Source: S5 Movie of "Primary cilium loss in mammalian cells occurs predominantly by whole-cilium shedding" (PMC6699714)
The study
The authors starve mouse kidney collecting duct cells (IMCD3) of serum so that many grow a primary cilium, add serum back to push them into the cell cycle, and follow individual cilia live by confocal microscopy to learn by what physical process cilia are lost.

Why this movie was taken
It follows a short cilium on one serum-stimulated cell. Green is SSTR3::GFP, a plasma membrane marker enriched in the ciliary membrane; it does not report the axoneme. The line may also carry a red centrosome marker (mCherry-PACT), but no red is visible in the two frames checked. Single panel, a 3D rendering of confocal stacks that appears to be seen from the side (a companion movie gives the top view). Stacks are about 54 s apart; the printed clock runs from 0 to 9 min 58 s, apparently an excerpt of a longer recording. Slices within a stack are about 2.6 s apart, so anything moving during a stack can look distorted. Scale bar 8 µm.

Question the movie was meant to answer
What happens to the ciliary membrane over time after serum stimulation, and how quickly?

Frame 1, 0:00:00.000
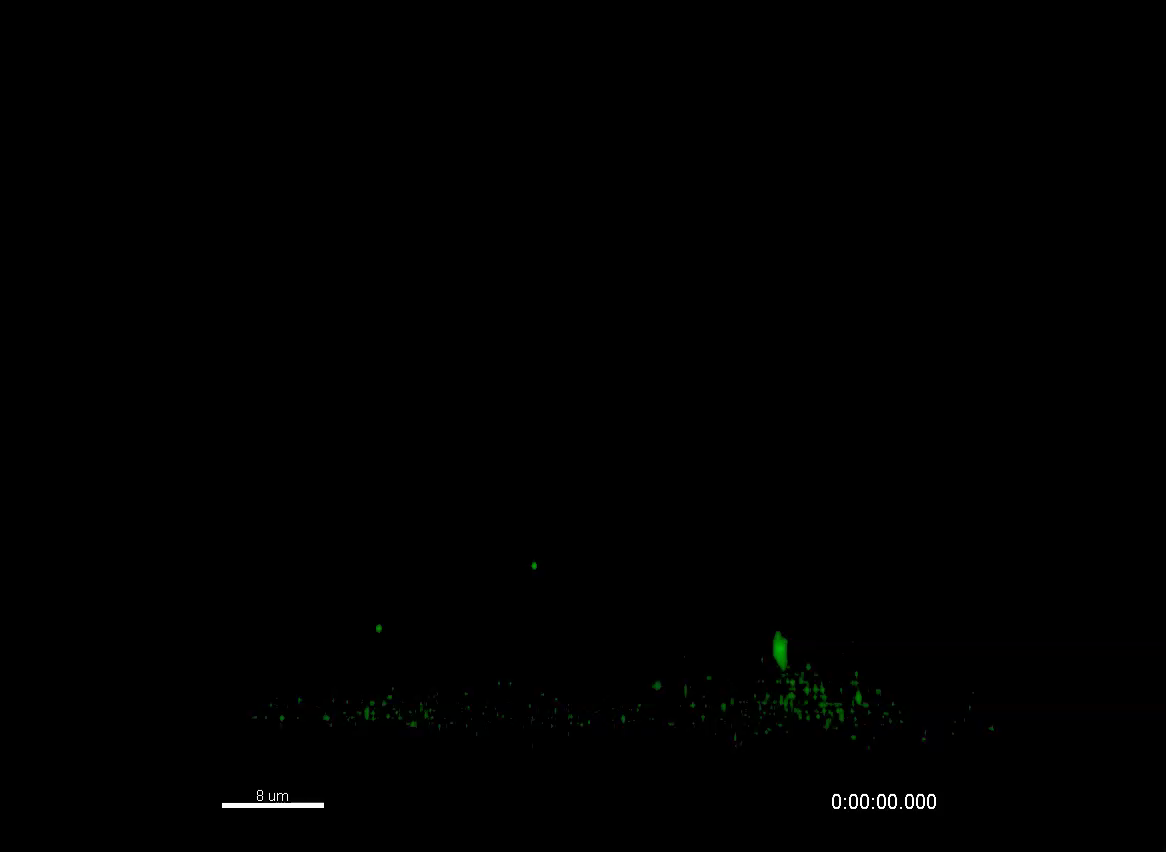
The IMCD3 cell still carries a primary cilium at the start of this excerpt: a single short projection, about 3 µm long by the scale bar, standing above the cell body and rich in SSTR3::GFP. A primary cilium is a microtubule axoneme grown from the mother centriole and wrapped in a specialised extension of the plasma membrane. A diffusion barrier at its base, together with IFT and BBSome traffic, lets receptors such as SSTR3 concentrate there, which fits the strong signal in the cilium against the sparse puncta below. Those puncta probably mark receptor in vesicles or at the cell surface, and they outline a cell layer that bulges beneath the cilium.

Because the centriole is needed for division, cells returning to the cycle generally lose the cilium. They could resorb it gradually into the cell, sever part of it, or shed it whole, and the speed and destination of the membrane should help separate these. SSTR3::GFP follows membrane only, so the axoneme and centriole are unseen here.

For now the ciliary membrane looks continuous, tapering toward the cell with its base at or just above the puncta, so it is probably still attached. Its apparent thickness is mostly optical blur, not swelling.

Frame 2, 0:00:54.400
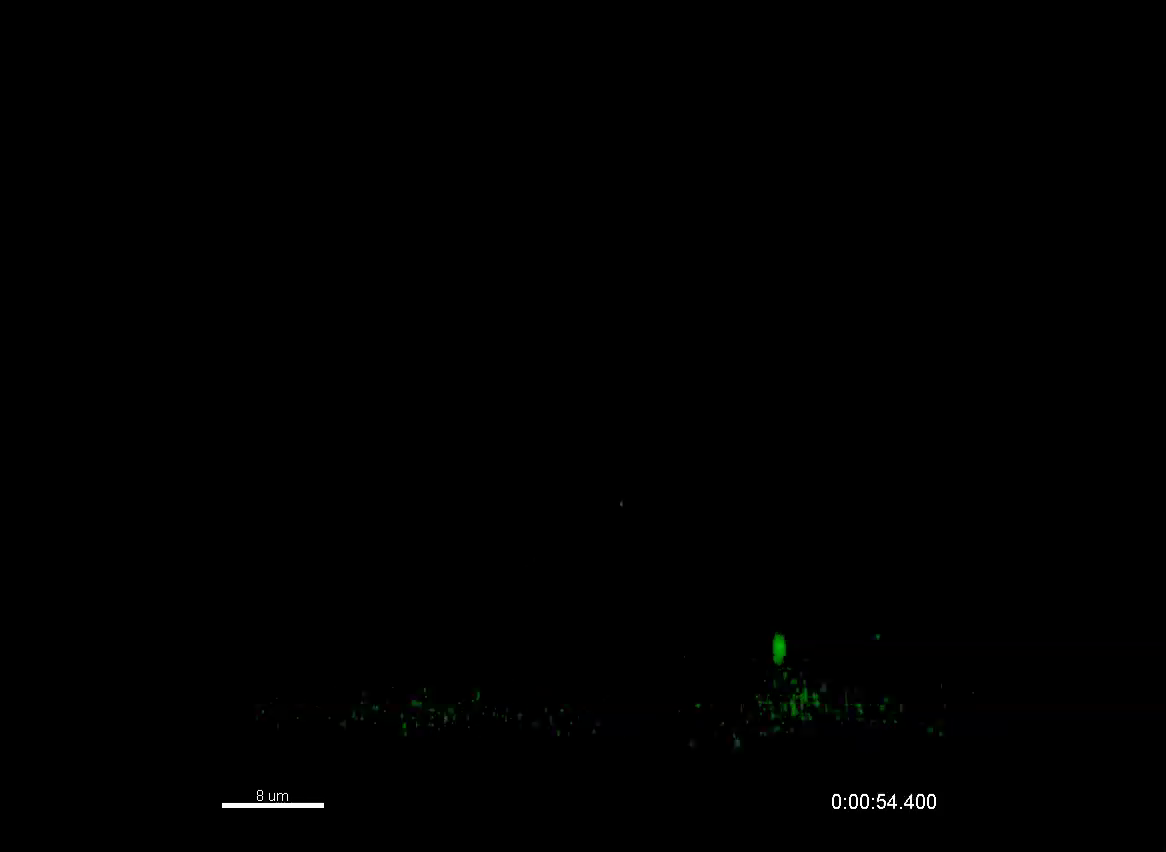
The cell keeps its cilium through this first minute, with no sign of gradual withdrawal into the cell or sudden loss. The tip stays at the same height above the cell and the SSTR3::GFP signal is about as strong, so most of the receptor-rich membrane is still in place.

The one difference is at the base: the tapered lower end is now blunt and ends about 0.4 µm higher, shortening the labelled membrane from roughly 3 to 2.6 µm. If real, this could mean that membrane at the base is thinning or losing receptor, perhaps an early step toward separation. A slight tilt or sway during the stack would look the same, and a change this small is near the axial resolution, so it is not yet evidence of shortening or severing. The thin dark gap beneath cannot settle attachment either, since dim membrane or an unlabelled axoneme could span it.

The puncta below have rearranged too completely to follow individually, so they show no transfer of ciliary membrane into the cell.

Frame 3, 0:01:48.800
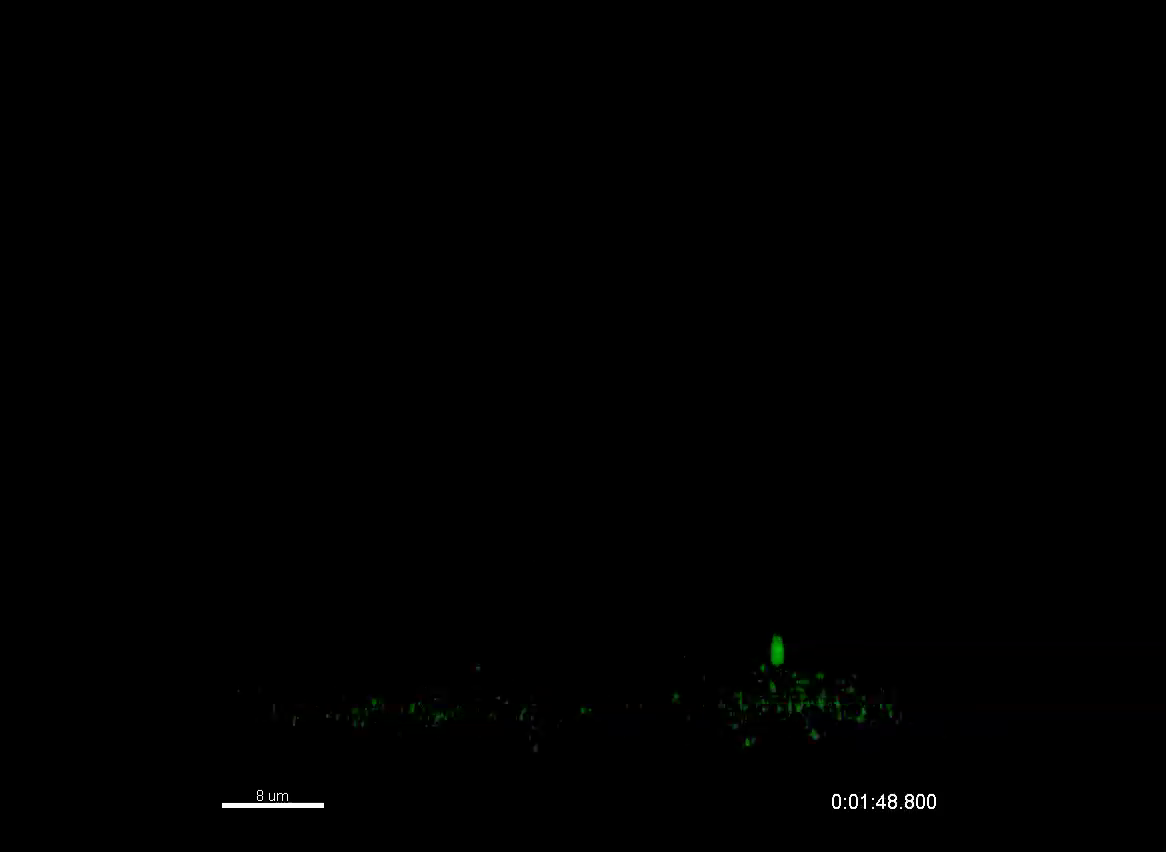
The cilium holds steady through this second minute: the cell neither draws its membrane in nor sheds it. The labelled membrane is still about 2.5 µm long, its base has stayed at the slightly higher level seen a minute ago, and SSTR3::GFP is about as bright. The small retreat at the base has therefore neither reversed nor progressed, which argues against steady resorption at a rate that would be obvious within a minute or two, though slower shortening would be missed.

The profile has changed subtly, with the tip narrower and the base broader and more squared off. Slight bending or swaying during the stack could do this, so it need not mean that receptor has moved toward the base.

One punctum now lies just beside and below the base. It could be a vesicle or a patch of surface receptor, but nothing links it to the cilium, and the other puncta have again changed too much to follow. Attachment remains likely but unproven.

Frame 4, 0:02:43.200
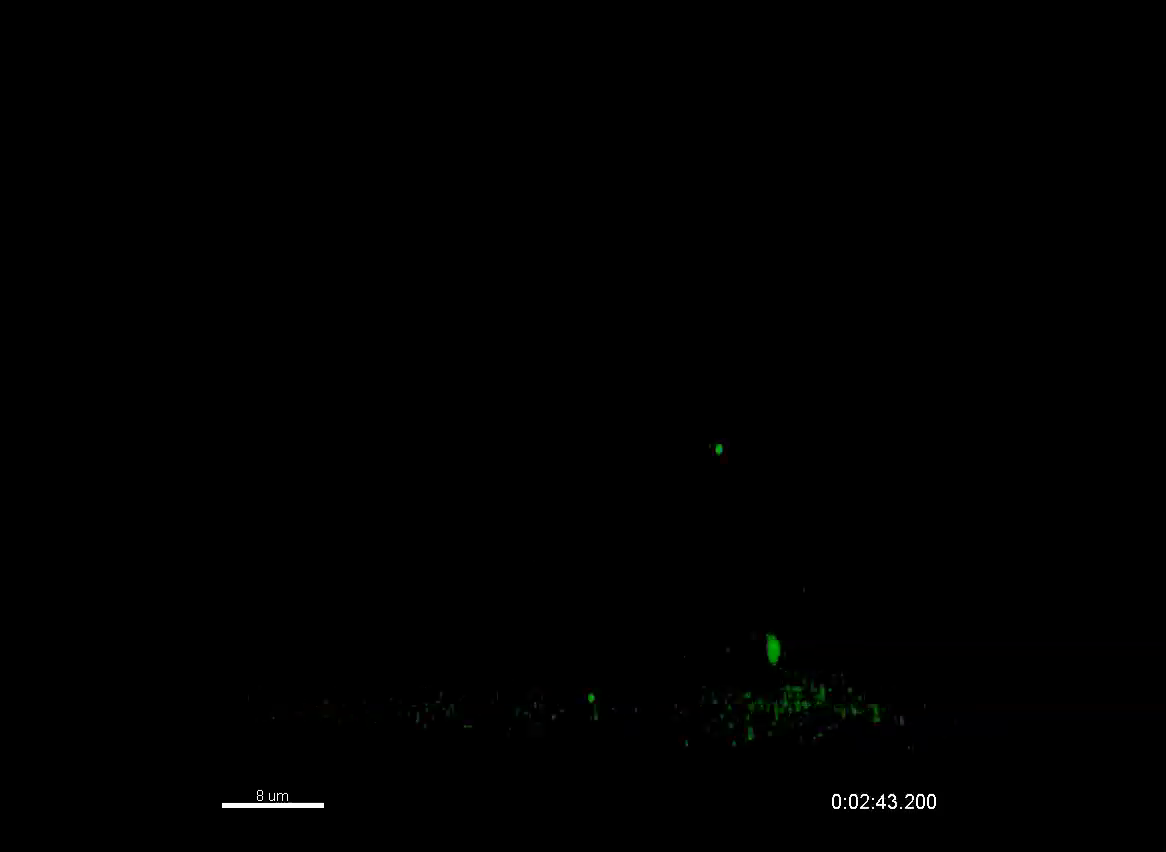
The cell still holds its ciliary membrane outside, now for nearly three minutes. SSTR3::GFP is about as bright, and the labelled membrane is still about 2.4 to 2.5 µm long at the same height, so there is still no sign of resorption or wholesale loss. The cilium has shifted sideways by about 0.3 µm and leans slightly, its base tapering again. That reversal supports reading the earlier squared base as tilt or sway rather than receptor moving. A flexible, attached cilium pushed by fluid would probably move this way.

The puncta beneath the base have thinned out, leaving a clearer gap. Only a few specks near background trail from the base toward the cell, too faint to show a membrane stalk, so attachment is less certain than before but not excluded.

A small labelled particle has appeared about 14 µm above the cilium. It could be a vesicle released by some cell, or drifting debris; nothing shows it came from this cilium, which has not measurably shortened.

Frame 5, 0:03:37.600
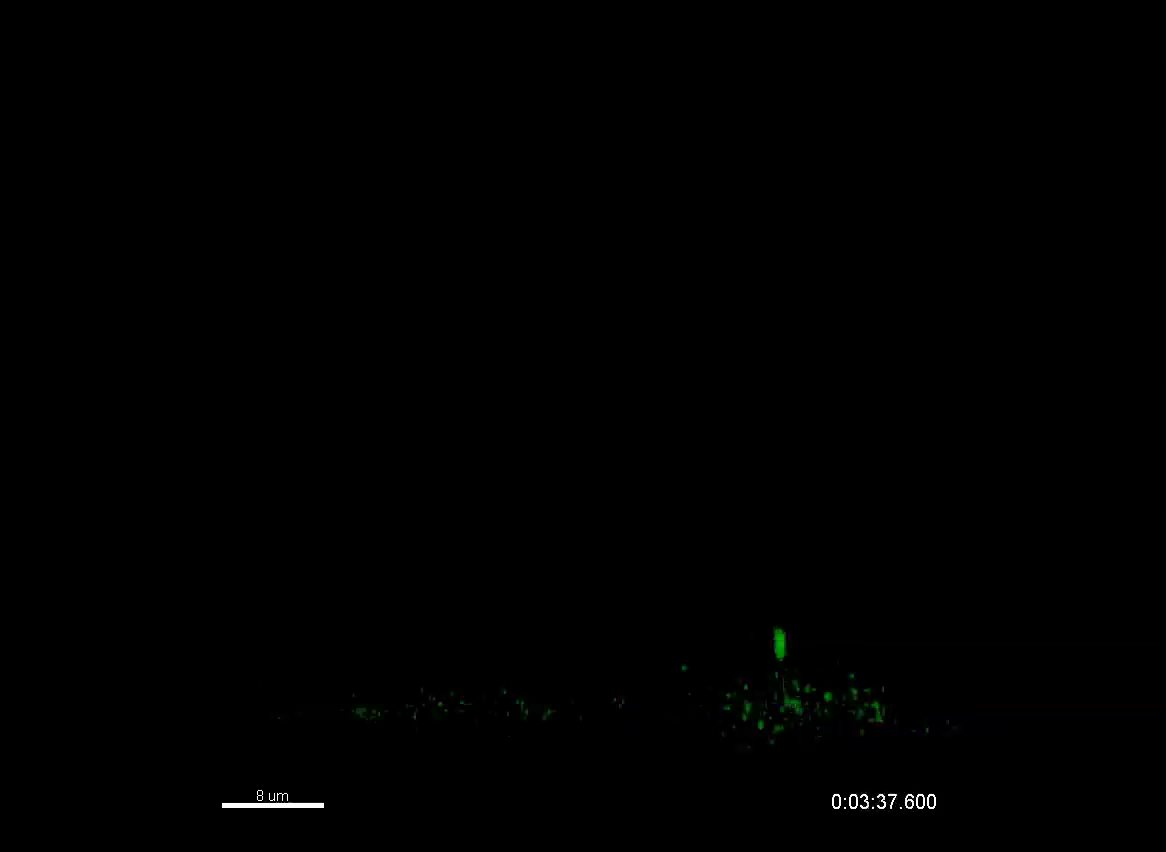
The cell still has its ciliary membrane outside, but the whole cilium now sits about 0.4 to 0.5 µm higher. Tip and base have risen together while the labelled length stays near 2.5 µm and SSTR3::GFP about as bright. Resorption would instead lower the tip or shorten the membrane, so this interval again argues against it. The cilium has also moved about 0.5 µm sideways and stands more upright.

Straightening a slight lean would lift the tip only a little, and the neighbouring cell layer has not obviously risen, so the lift may mean the connection at the base is stretching or loosening. Movement during the stack could also produce it, and one time point cannot establish detachment.

A broken line of faint specks now runs below the base toward the cell. It could be a thin membrane tether or surface puncta lined up by chance, so attachment remains open.

The particle high above has gone, as expected of something drifting in the medium.

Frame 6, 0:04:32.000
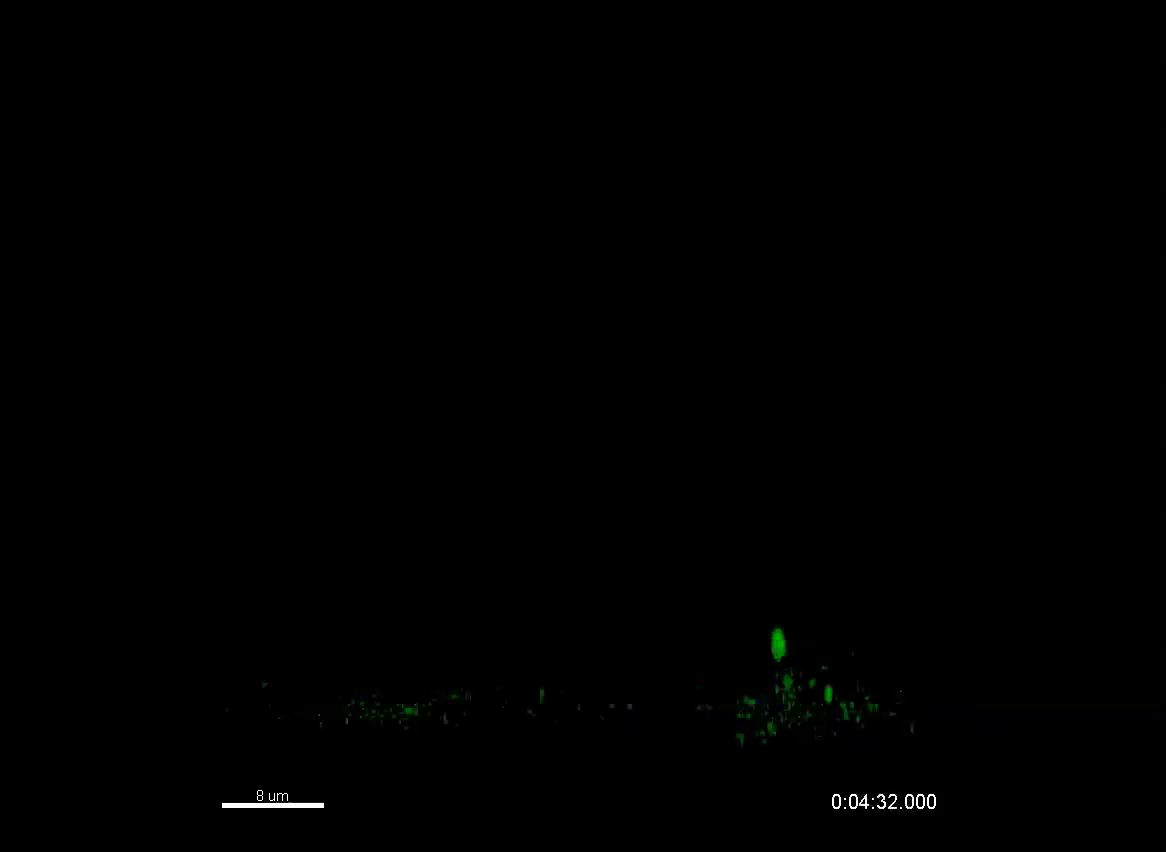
The cell's ciliary membrane stays outside, and the lift seen a minute ago has held: tip and base are within about 0.1 µm of their raised positions. That makes a single distorted stack a less likely cause. The cilium has not kept rising or drifted away, though, so it is probably still tethered.

The labelled membrane is about a quarter wider than a minute ago, at nearly unchanged length (about 2.6 to 2.7 µm), but this only returns it to the width of about 1.1 µm it had in the first two minutes. The previous stack was the unusually thin one, so nothing here indicates swelling before scission. The total SSTR3::GFP signal has likewise recovered to its earlier level, so neither resorption nor partial shedding is apparent.

A dim punctum lies 1 to 2 µm below the base, among faint specks that still do not form a continuous stalk. Another, about 4 µm to one side, is brighter and taller where a smaller one lay before, perhaps a vesicle or clustered surface receptor. Without any measurable loss from the cilium, nothing suggests that its membrane supplied either.

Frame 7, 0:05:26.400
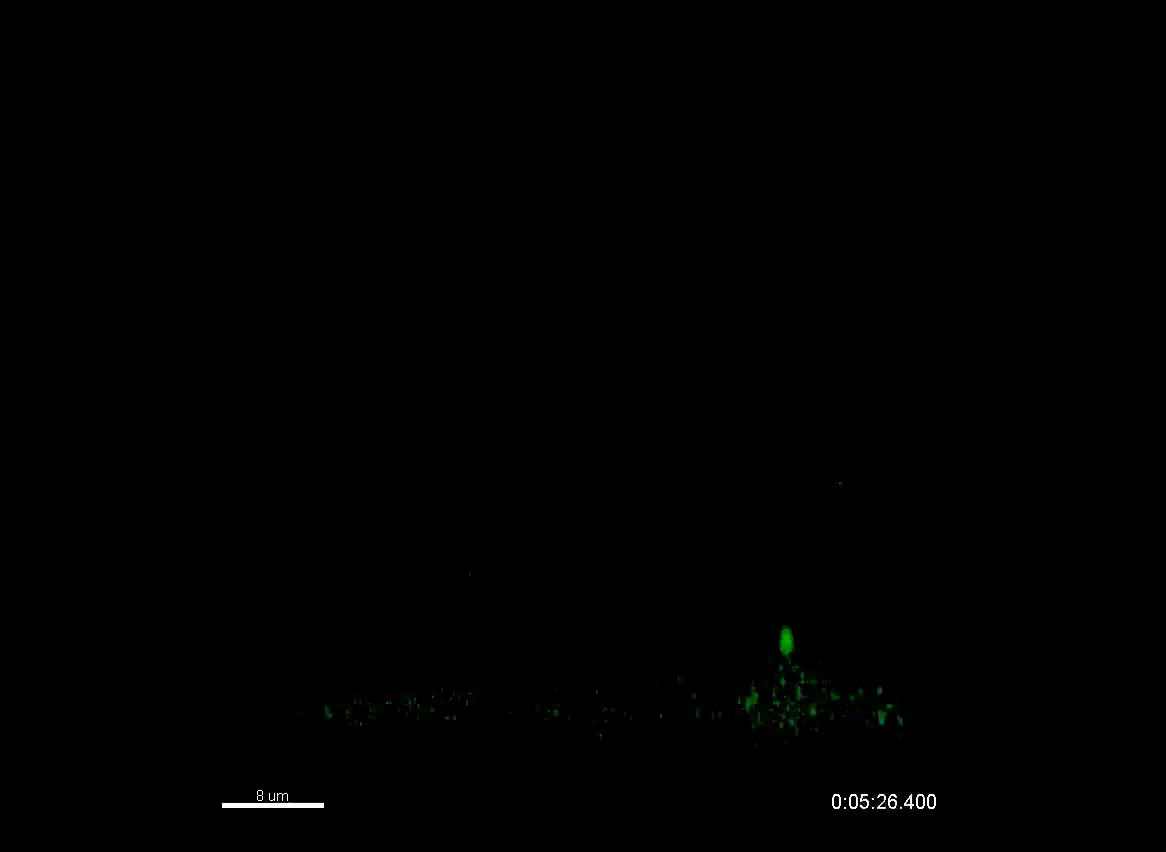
The cell still keeps its ciliary membrane outside, and over this minute the cilium sways rather than leaves. It has moved about 0.6 µm sideways, while the tip stays at the same height. The lift has therefore lasted nearly two minutes without turning into escape, which fits a cilium still held at its base, though held loosely.

The labelled membrane is shorter, about 2.3 against 2.7 µm, and the loss is at the base, not the tip. SSTR3::GFP is about as bright in what remains. Thinning or receptor loss at the base is possible, but lengths have varied by a similar amount before, so this is not yet shortening. The width is little changed, with no further swelling.

A faint tail and specks run from the base down to the cell, perhaps a thin membrane tether or chance surface puncta. The bright punctum to the side is no longer recognisable, so it was probably a mobile vesicle or transient cluster rather than a lasting deposit of ciliary membrane.

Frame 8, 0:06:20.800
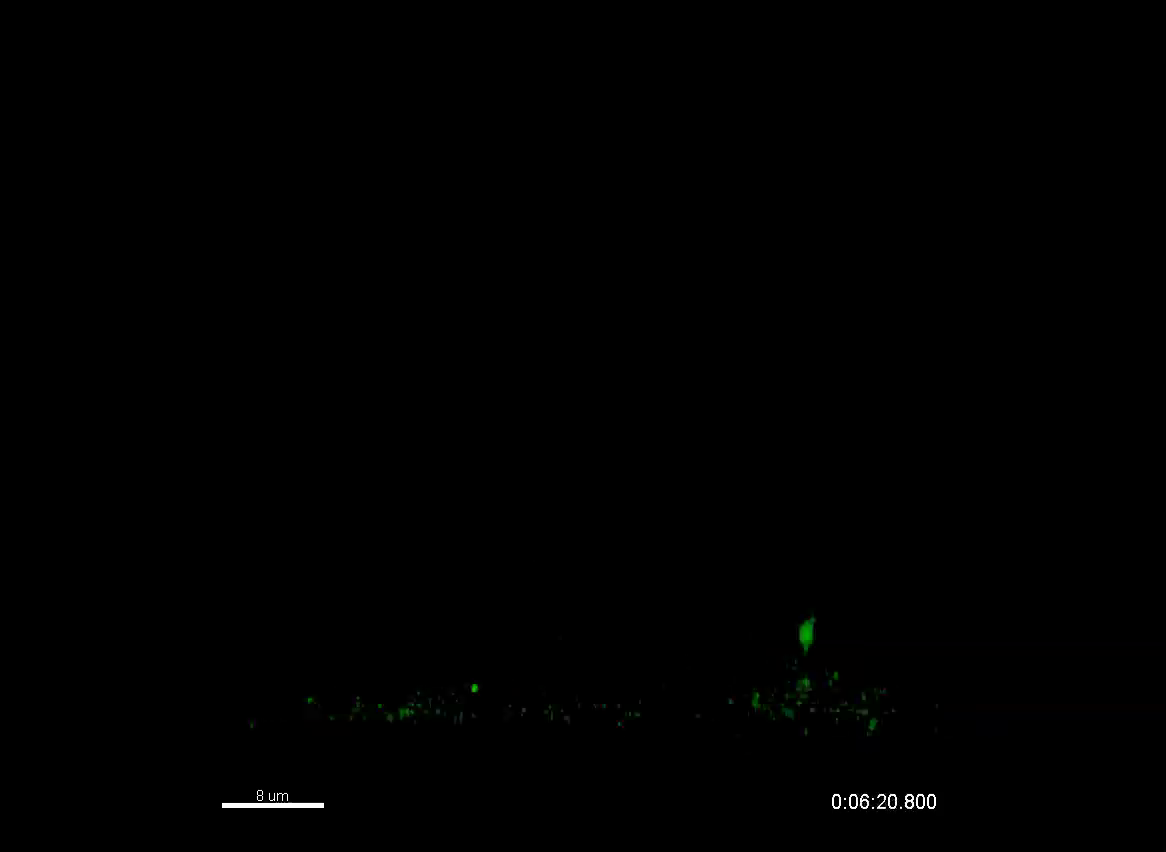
The cell's hold on its cilium now looks weaker. The cilium has moved about 1.5 µm sideways, its largest displacement so far, and its bulk has risen about 0.5 µm. Base and tip have travelled together, whereas a cilium pivoting on a fixed base would swing mainly at its tip, and the cell layer has not obviously shifted as far. This favours a long, slack membrane tether or complete separation over the loose hold at the base I favoured a minute ago.

Beneath the short tapered base, the faint trail has given way to a dark gap of about 1.6 µm, although a dim tether or unlabelled axoneme could still span it. The slanted extension at the tip could be a bud or thin membrane protrusion, but movement during the stack could draw it out too.

SSTR3::GFP remains about as bright, so the ciliary membrane is being displaced largely intact rather than resorbed. The bright punctum over 20 µm away shows no link to it.

